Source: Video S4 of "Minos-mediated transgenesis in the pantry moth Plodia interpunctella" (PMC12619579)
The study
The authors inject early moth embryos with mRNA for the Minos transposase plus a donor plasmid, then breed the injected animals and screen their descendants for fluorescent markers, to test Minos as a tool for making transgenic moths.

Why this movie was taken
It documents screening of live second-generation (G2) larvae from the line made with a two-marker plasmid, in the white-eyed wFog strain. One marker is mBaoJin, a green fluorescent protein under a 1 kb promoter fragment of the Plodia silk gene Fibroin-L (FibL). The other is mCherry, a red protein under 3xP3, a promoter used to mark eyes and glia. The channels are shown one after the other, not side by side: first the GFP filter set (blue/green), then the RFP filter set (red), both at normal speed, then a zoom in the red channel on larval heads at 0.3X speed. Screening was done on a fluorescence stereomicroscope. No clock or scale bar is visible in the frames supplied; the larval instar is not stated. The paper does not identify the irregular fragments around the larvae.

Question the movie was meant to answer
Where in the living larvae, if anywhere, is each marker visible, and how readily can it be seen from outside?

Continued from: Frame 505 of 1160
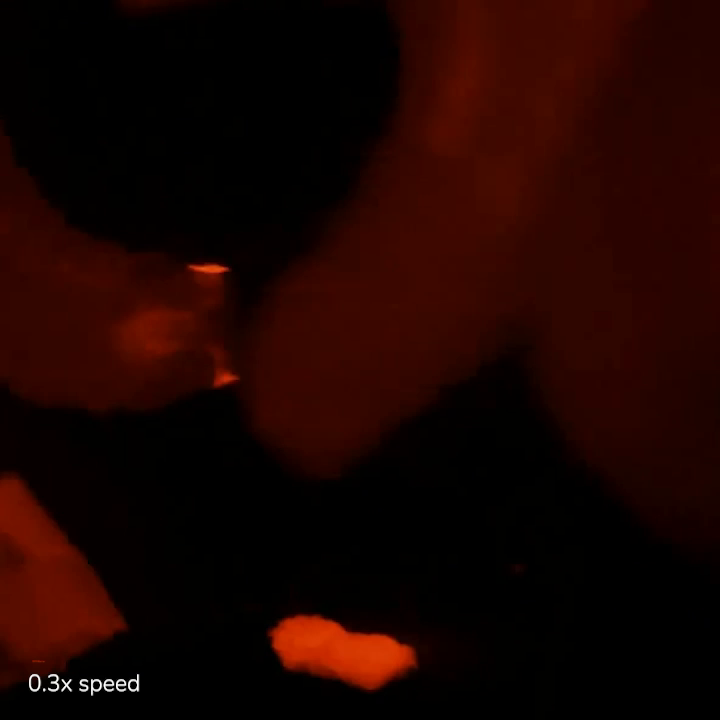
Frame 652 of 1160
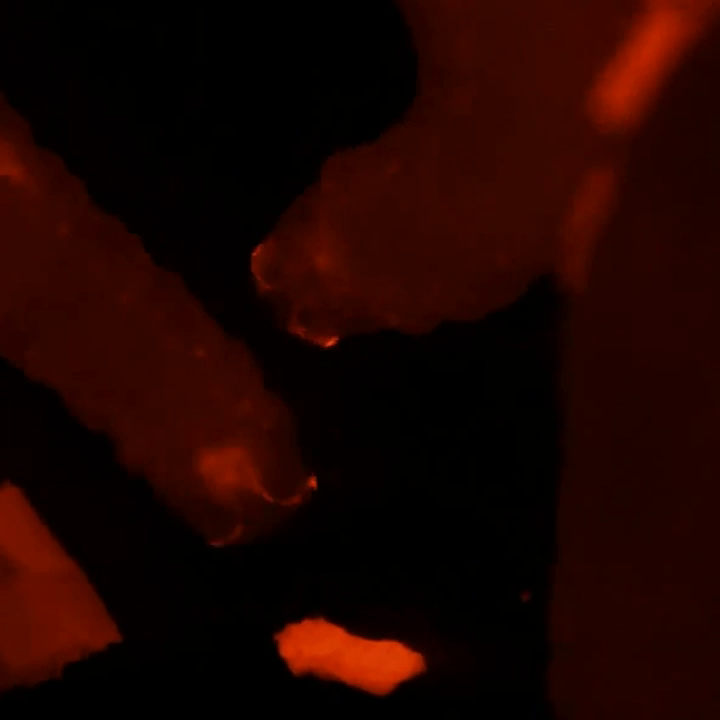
The larvae touch or nearly touch heads, part and approach again. The left one then swings away and pushes past, showing its head from a new angle. A thin curved strand now runs inward from one lateral mark toward its central patch. Stemmatal photoreceptors send axons to the brain's optic lobes, so mCherry in the stemmata, their nerve and surrounding glia, or brain could produce this layout. This favours the nervous system over mandibles, although antennal bases or internal head-capsule ridges could also form strands, and a non-transgenic sibling is still needed.

The other larva's blank end regains a faint patch and two marginal arcs, so it was a head, as suspected at frame 505. The marks shift between bars, arcs and threads as each head turns, a change of posture and focus rather than expression.

Small points now dot the left larva's trunk; peripheral neurons or glia are possible, but so are bristle bases.

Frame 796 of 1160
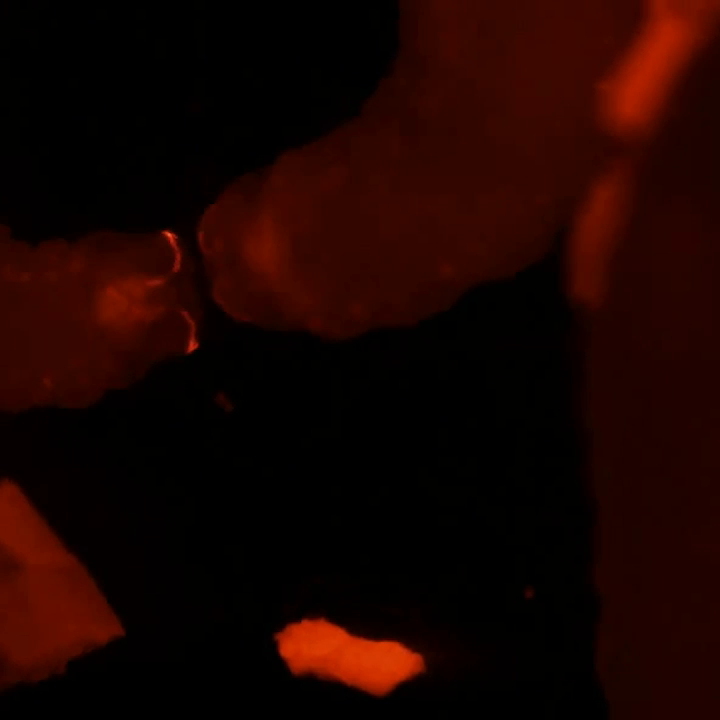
The left larva swings its head round quickly to face its neighbour, then adjusts slowly, and this view gives the best evidence yet for a labelled visual pathway. On each side, a bright lateral mark continues into a thin strand that loops forward and then back toward the central patch. The pattern is paired and holds as the head shifts, with the strand nearest the patch often faint. The simplest reading is 3xP3-mCherry in the stemmata, the nerve carrying their axons (or its glia), and the brain. Two-sided strands converging on the patch make isolated mandible edges less likely, but antennal nerves or autofluorescent head-capsule ridges remain possible without a non-transgenic sibling.

The right larva first shows similar paired arcs, then its head turns or lifts; the arcs thin to a faint rim while its patch spreads into a broad glow. Its partner stays bright, so this is posture or focus, not mCherry loss. External visibility therefore depends strongly on how the head is held.

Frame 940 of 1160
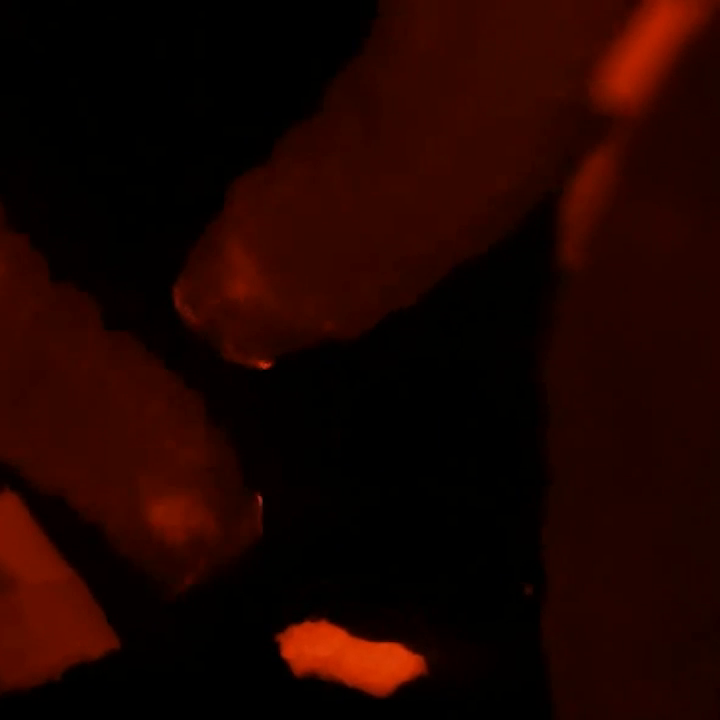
The left larva keeps its head facing its neighbour, drifting only slowly, then swings it quickly away toward the nearby fragment. During the pause, the candidate visual pathway is clearest: one lateral mark opens into a short, flat cap at the head's edge, and a single strand runs from it almost continuously into the central patch. A cluster of stemmata at the surface, sending bundled axons to the brain, would look like this if 3xP3-mCherry fills the photoreceptors or their glia. The patch looks faintly subdivided, perhaps brain lobes, though that detail is near the resolution limit.

The right larva's two arcs sharpen again, supporting posture or focus as the cause of their earlier thinning. After the swing, the left head keeps its patch but shows only a thin streak on one side and a faint trace on the other. The patch thus tolerates turning better than the strands do. Antennal nerves and head-capsule autofluorescence still need a non-transgenic control.

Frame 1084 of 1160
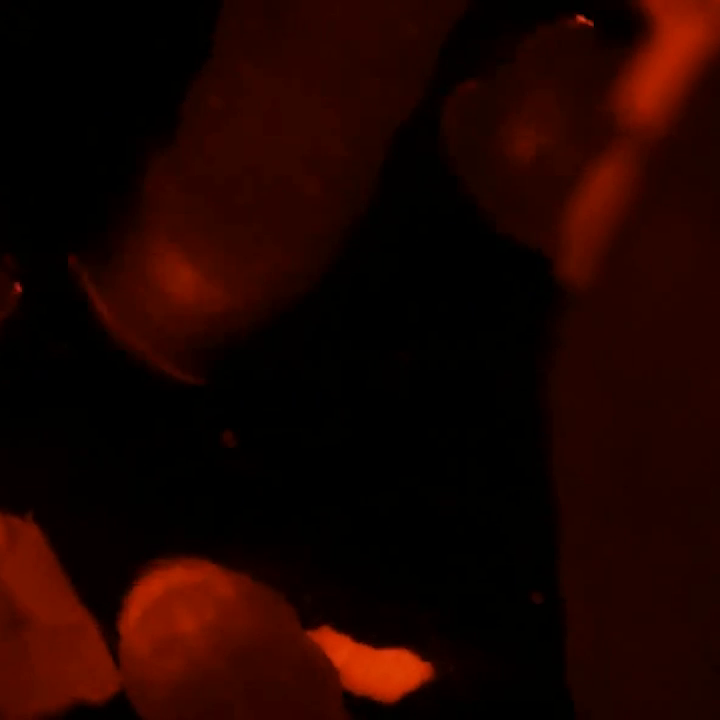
The left larva crawls forward past its neighbour, bringing its silk-gland region into view, and the gland carries red signal too. A smooth band runs along one flank with a fainter partner opposite; both hold still while the larva pauses, as paired glands would. The movie's caption calls this FibL cross-activation of mCherry. Regulatory elements in the FibL fragment probably act on the nearby 3xP3 minimal promoter in the same transgene, so gland cells make mCherry as well. Bleed-through of very bright mBaoJin would look similar, and these frames cannot exclude it. The bands also strengthen the silk-gland reading of the streaks seen at low magnification.

Meanwhile the right larva swings its head round and shows both lateral marks with strands converging on its patch, repeating the candidate visual pathway in a second animal before its marks smear into a rim as the head turns or lifts.

The left larva then speeds up, its rear blurring, probably as it lifts, before passing as a rounded, glowing end. A diffuse end glow alone thus does not identify a head. A newcomer beside the fragments repeats the patch with two marginal marks.

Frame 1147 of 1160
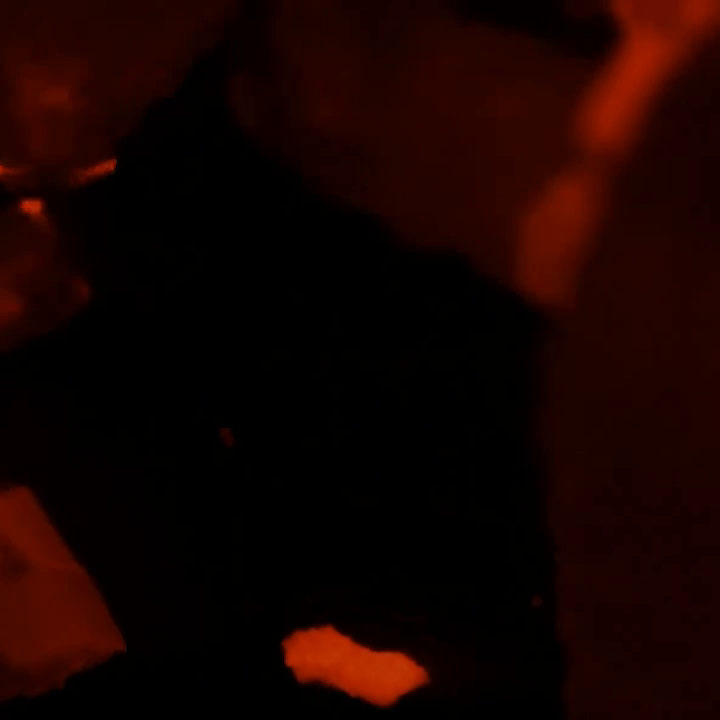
Another head-to-head encounter now shows the same arrangement in two animals at once, strengthening the case that 3xP3-mCherry marks the visual system. The larva whose marks had smeared into a rim swings aside, shows a sharper mark, then carries its head out of view. It returns with two bright lateral streaks in front of its patch. A second larva brings up its head opposite, with one compact mark, a fainter one on the other side and a deeper glow. Such rapid, reversible changes support posture and focus, not expression, as the cause of the earlier smear.

The newcomer slowly extends beyond its fragment, its patch briefly breaking into several spots, possibly brain lobes or glial clusters. It then reaches farther and blurs, losing its marks, probably by lifting.

Small trunk points recur on the returning larva, so they are not peculiar to one animal; peripheral neurons and bristle bases both remain possible. Stemmata, their nerves and brain or glia are still the best reading of the head signal, pending a non-transgenic control.

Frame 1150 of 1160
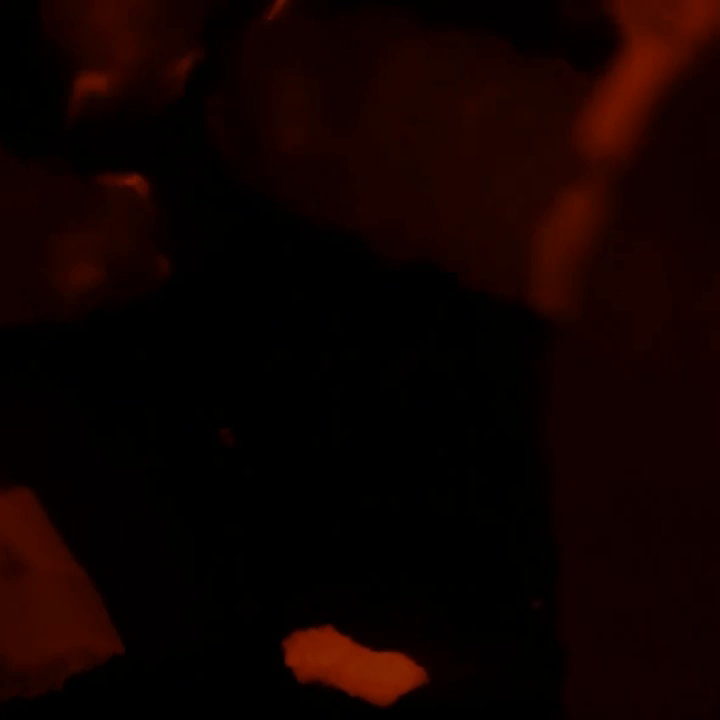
The two larvae facing each other have shifted, and the candidate visual-system signals travel with each head as a set. The lower larva has pushed its head forward: its compact mark, its fainter opposite mark and its deeper glow move together by about the same amount, as stemmata and brain fixed inside one head capsule would. The other larva's head has moved back and to the side, and its paired marks now look blurred and bent rather than like thin streaks, probably because the head turned or left focus.

The shift appears as one abrupt step because slowed playback holds each camera image for several frames, so it took about one camera interval and the stillness afterward is not rest. Animals and stationary fragments darken together, pointing to another fade rather than mCherry loss.

The bright blocks along the edge of a large neighbouring larva narrow slightly at their lower end. They are separate, blunt-ended pieces, the upper one brighter than the gland band seen at frame 1084 and joined to a branching bright piece, so they are probably a fragment lying against the animal. Silk gland cannot be excluded in so blurred a view, but they are not good evidence for it.

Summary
Two transgene promoters act in different organs of these larvae. In frames 1–226, FibL-driven mBaoJin fills paired flank bands confined to one stretch of the body. The bands bend and travel with the crawling animals, as silk glands would. Limits at both ends suggest the posterior, fibroin-making region: in Plodia, FibL mRNA is confined to the posterior gland, which runs beside the gut in mid-abdomen (PMC12661448). No gland was dissected here.

In the red channel (frames 232–496), searching larvae carry a dim patch behind the head tip and small marginal points. Magnified and slowed (frames 499–1150), several heads show paired lateral marks. Thin strands run inward from them toward the patch, best at 652, 796 and 940, and in a second animal just before 1084. 3xP3-mCherry in stemmata, their nerves or glia, and brain is the simplest reading. A 3xP3::EGFP hatchling in a companion movie shows the same lateral spots, looping strands and brain signal. Head turning and focus make these signals appear and vanish.

Around 1084 a passing larva also shows red flank bands. Brightness changes shared with the fragments are video fades (226–238, 490–505, 1150), so the movie shows established expression, not promoters switching on or off.

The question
The movie answers partly. Location and visibility are clear for mBaoJin: paired, probably posterior silk glands, easily seen through intact cuticle in several larvae (1, 97, 226).

mCherry is visible in the head, most likely in the visual system and brain or glia (652, 796, 940, 1147). It is hard to see at low magnification, where fragments outshine it (382, 490), and needs zoom and a favourable head angle. Flank bands at 1084, and probably the streaks at 235–382, suggest a second site in the silk gland.

The matching EGFP pattern makes head autofluorescence less likely, but only a non-transgenic sibling would exclude it. The movie also cannot separate neurons from glia, or gland mCherry from mBaoJin bleed-through.

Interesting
1. *Red signal in the silk gland* (1084; probably also the streaks at 235–382). The caption attributes it to FibL cross-activation, so FibL elements may drive the nearby 3xP3 minimal promoter. Fairly confident about the gland, less about the cause. The bright blocks beside a large larva (652 to 1150) are probably a fragment and should not be counted. Test with FibL-mBaoJin-only larvae, mCherry antibody or in situ hybridization on dissected glands, and insulators between the markers.

2. *Strands joining lateral marks to the central patch* (652, 796, 940). These could be stemmatal axons or their glia, making a living view of the larval visual pathway. Fairly confident, because another fluorophore under 3xP3 gives the same layout in a hatchling, and stemmata and ganglia are labelled in other Plodia 3xP3 lines (PMC9816379); antennal nerves are the main alternative. Test by confocal imaging of dissected heads with photoreceptor and glial (Repo) markers, beside non-transgenic siblings.

3. *Small trunk points* in at least two larvae (652, 1147). They could be 3xP3-active peripheral neurons, ganglia or glia, or just autofluorescent bristle bases. A companion red-channel movie of a larva with the same transgene shows similar rows of points, and its caption reports isolated ganglia along the body. Low to moderate confidence. Test whether they persist in non-transgenic siblings, match bristle positions, or co-stain with neuronal (HRP) or glial antibodies.

